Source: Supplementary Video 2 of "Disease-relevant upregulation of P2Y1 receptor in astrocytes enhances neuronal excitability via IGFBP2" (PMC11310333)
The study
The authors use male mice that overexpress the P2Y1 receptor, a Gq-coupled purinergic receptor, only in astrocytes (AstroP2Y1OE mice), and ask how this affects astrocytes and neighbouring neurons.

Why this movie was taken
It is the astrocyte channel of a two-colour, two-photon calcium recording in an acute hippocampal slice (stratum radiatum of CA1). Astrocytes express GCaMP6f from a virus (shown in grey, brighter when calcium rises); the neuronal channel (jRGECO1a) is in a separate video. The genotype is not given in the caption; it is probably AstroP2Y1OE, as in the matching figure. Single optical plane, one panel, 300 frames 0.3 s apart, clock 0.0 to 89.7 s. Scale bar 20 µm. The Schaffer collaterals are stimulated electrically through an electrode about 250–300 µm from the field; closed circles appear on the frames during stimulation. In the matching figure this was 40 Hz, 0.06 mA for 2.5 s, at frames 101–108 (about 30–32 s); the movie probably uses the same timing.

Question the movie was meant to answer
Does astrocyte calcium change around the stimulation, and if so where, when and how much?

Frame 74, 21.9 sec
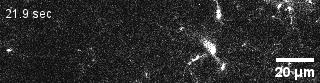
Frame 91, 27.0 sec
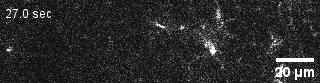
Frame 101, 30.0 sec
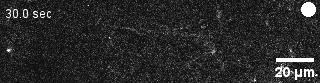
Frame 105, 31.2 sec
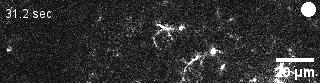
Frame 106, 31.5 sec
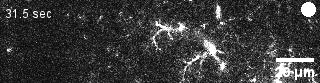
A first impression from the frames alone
Territories ignite from right to left spontaneously, but in nearly the opposite order when evoked. Seen: in the first spontaneous episode the upper-right processes are bright at 17.7 s, the upper-edge process by 20.4 s, the central soma by 21.9 s and the left arbor's stem at 22.8 s. Before the second episode, upper-right sites are again active (76.8-81.0 s) before the central cell at 81.9 s. In the evoked response the left arbor and central branch lead (31.2 s), the upper-edge process follows (31.5 s) and the upper-right comes last (about 32.4 s). The first two steps span roughly 35 µm in a few seconds, a pace compatible with known astrocyte calcium waves. Inference: a spontaneous initiator may lie at or beyond the right edge and recruit neighbours, while synaptic drive ignites by local threshold. The upper-right lag could be a refractory effect of its activity 7-12 s earlier. The notes treated these sites as independent because no continuous front was visible in one plane.

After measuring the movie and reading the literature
Astrocyte "reversed firing order" does not hold up
Brain support cells in this slice seemed to light up right-to-left on their own and the other way when nerve fibres were stimulated, but the full spontaneous order failed in the first of two episodes and all but failed in the second, and the one clear evoked feature is a single late corner seen once.

The first reader proposed that astrocyte territories ignite right to left by themselves and in nearly the opposite order when the Schaffer collaterals are stimulated. Deciding that needs many episodes and trains; there are two episodes and one train, and the other two videos are the same recording. What can be tested goes mostly against it.

In the first spontaneous episode the upper-right processes do precede the upper-edge process and then the soma, in all 400 re-measurements with varied regions and thresholds. But the left arbor, claimed to come last, was already flickering from about 14 s and preceded the upper edge and soma in 400 of 400, and the upper right in 284. The full chain appeared in 0 of 400. The left stem at 22.8 s is a repeat bout. My own count also has a weak point: the arbor's node led the upper right in only 165 of 400.

In the second episode weak right-hand blips precede the centre by about 4 s; then upper edge, soma, bulb and node light within one frame and the arbor follows about 3 s later. The full chain held in 3 of 400, the coarse upper right, soma, arbor order in 272. Block onset order does not agree between episodes (rho 0.06), although the second does run against the evoked map (rho -0.45).

In the evoked response arbor, upper edge and upper right follow in that order in 320 of 400, as the reader saw. Yet the lower-right corner is first or tied in 391, so there is no left-to-right sweep. The upper right is last or tied in 383, about two frames late. Part of the smaller differences may come from row scanning (inference).

Why that corner is late is untested. Refractoriness fits poorly: soma and upper edge were about as active before the train, more so in its last five seconds, and still rose sooner; a right-edge patch with little prior activity was equally late. Local neuronal signal is of similar size there and does not predict astrocyte timing across 116 blocks (rho -0.06), though one measure showed it somewhat weaker.

The source paper states that evoked responses generally start at processes; its Figs 1 and 2 and Supplementary Figs 3 and 4 show no order. Process-to-soma spread with dependence on calcium history is known in CA1, and a spatial threshold for surges in cortex. The train here lasted about 7.5 s, not 2.5 s.

Verdict: real site-by-site times, several spontaneous foci, one late corner in one train; no demonstrated reversal.

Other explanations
1. Right-edge initiator recruiting leftward neighbours (reader), about 12%. For: UR -> edge -> soma in episode 1; blips before episode 2. Against: arbor active first in most variants; mid-right and lower right last in episode 1; about 4 s gap, then near-simultaneous central ignition in episode 2; lag correlations no better than shuffles. Off-plane source untestable.
2. Refractory UR (reader), about 8% as sole cause. For: UR strongly active at frames 58-85. Against: edge and soma had similar total prior activity (17.9 and 14.3 v 13.7) and more just before the train (frames 85-100: 5.3 and 6.3 v 1.0), yet rose about 2 frames sooner; a right-edge patch with low prior activity (5.0) was as late, frame 108. Blocks: prior activity 40-100 v evoked time rho -0.006; 78-100 rho -0.29, the wrong sign; 10-px blocks +0.09, p 0.32. One train cannot exclude a UR-specific depletion.
3. Weaker or later neuronal drive at UR, about 10%. For: in one box set UR jRGECO1a was lower in frame 101 than 102 (z 14 v 24) and smaller than elsewhere by frame 105 (z 8.9). Against: it responds in frame 101, its dF (19.1) and dF/F (0.28) match arbor (0.29) and edge (0.28), and block drive does not predict evoked time (rho -0.06, p 0.50).
4. Raster-scan timing. If rows scan top to bottom through most of 0.3 s, this may explain the sub-frame edge-soma difference (rho_y -0.43 to -0.22 on correction), not UR's 2 frames. Scan geometry unverified.
5. Saturation or weak signal: rejected for UR (z up to about 90).

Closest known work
Nearest: PMC11310333 (source, opened): evoked responses start at processes; same preparation; no order comparison.
PMC11089000 (Rupprecht 2024, opened): CA1 astrocytes in vivo; activity travels from distal processes to soma over seconds amid much uncoordinated local activity; propagation is lower after calcium activity in the prior 20 s, and earlier refractory-period work is cited. Differs: within-cell, in vivo, no P2Y1 overexpression, no spontaneous v evoked territory order.
PMC11649242 (Lines 2024, opened): evoked calcium starts in arbor domains and surges to the whole cell above about 23% of arbor active. Differs: cortex in vivo, no territory order.
PMC6277884 (abstract only): P2Y1-dependent enhanced spontaneous astrocyte transients in epileptic hippocampus. PMC5640625 (abstract only): gap-junction and ATP waves in culture.
Left as new: only a coarse order difference in 1 of 2 episodes and one late corner in 1 train, neither established.

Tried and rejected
Threshold sweep z 5-20 and 400 ROI/threshold variants: the full chain appears in 0/400 (episode 1) and 3/400 (episode 2). Block onset maps: negative rank agreement clear only for episode 2 v evoked. Lag correlation with circular shifts: no significant UR lead, low power. Refractoriness: null or opposite sign. Neuronal drive: does not predict evoked time. Neuronal trigger of spontaneous episodes: no jRGECO1a rise in four zones at frames 45-62 or 265-284, while the same measure detects the train at z 14 or more. Scan-row correction: reduces but does not remove the y trend.

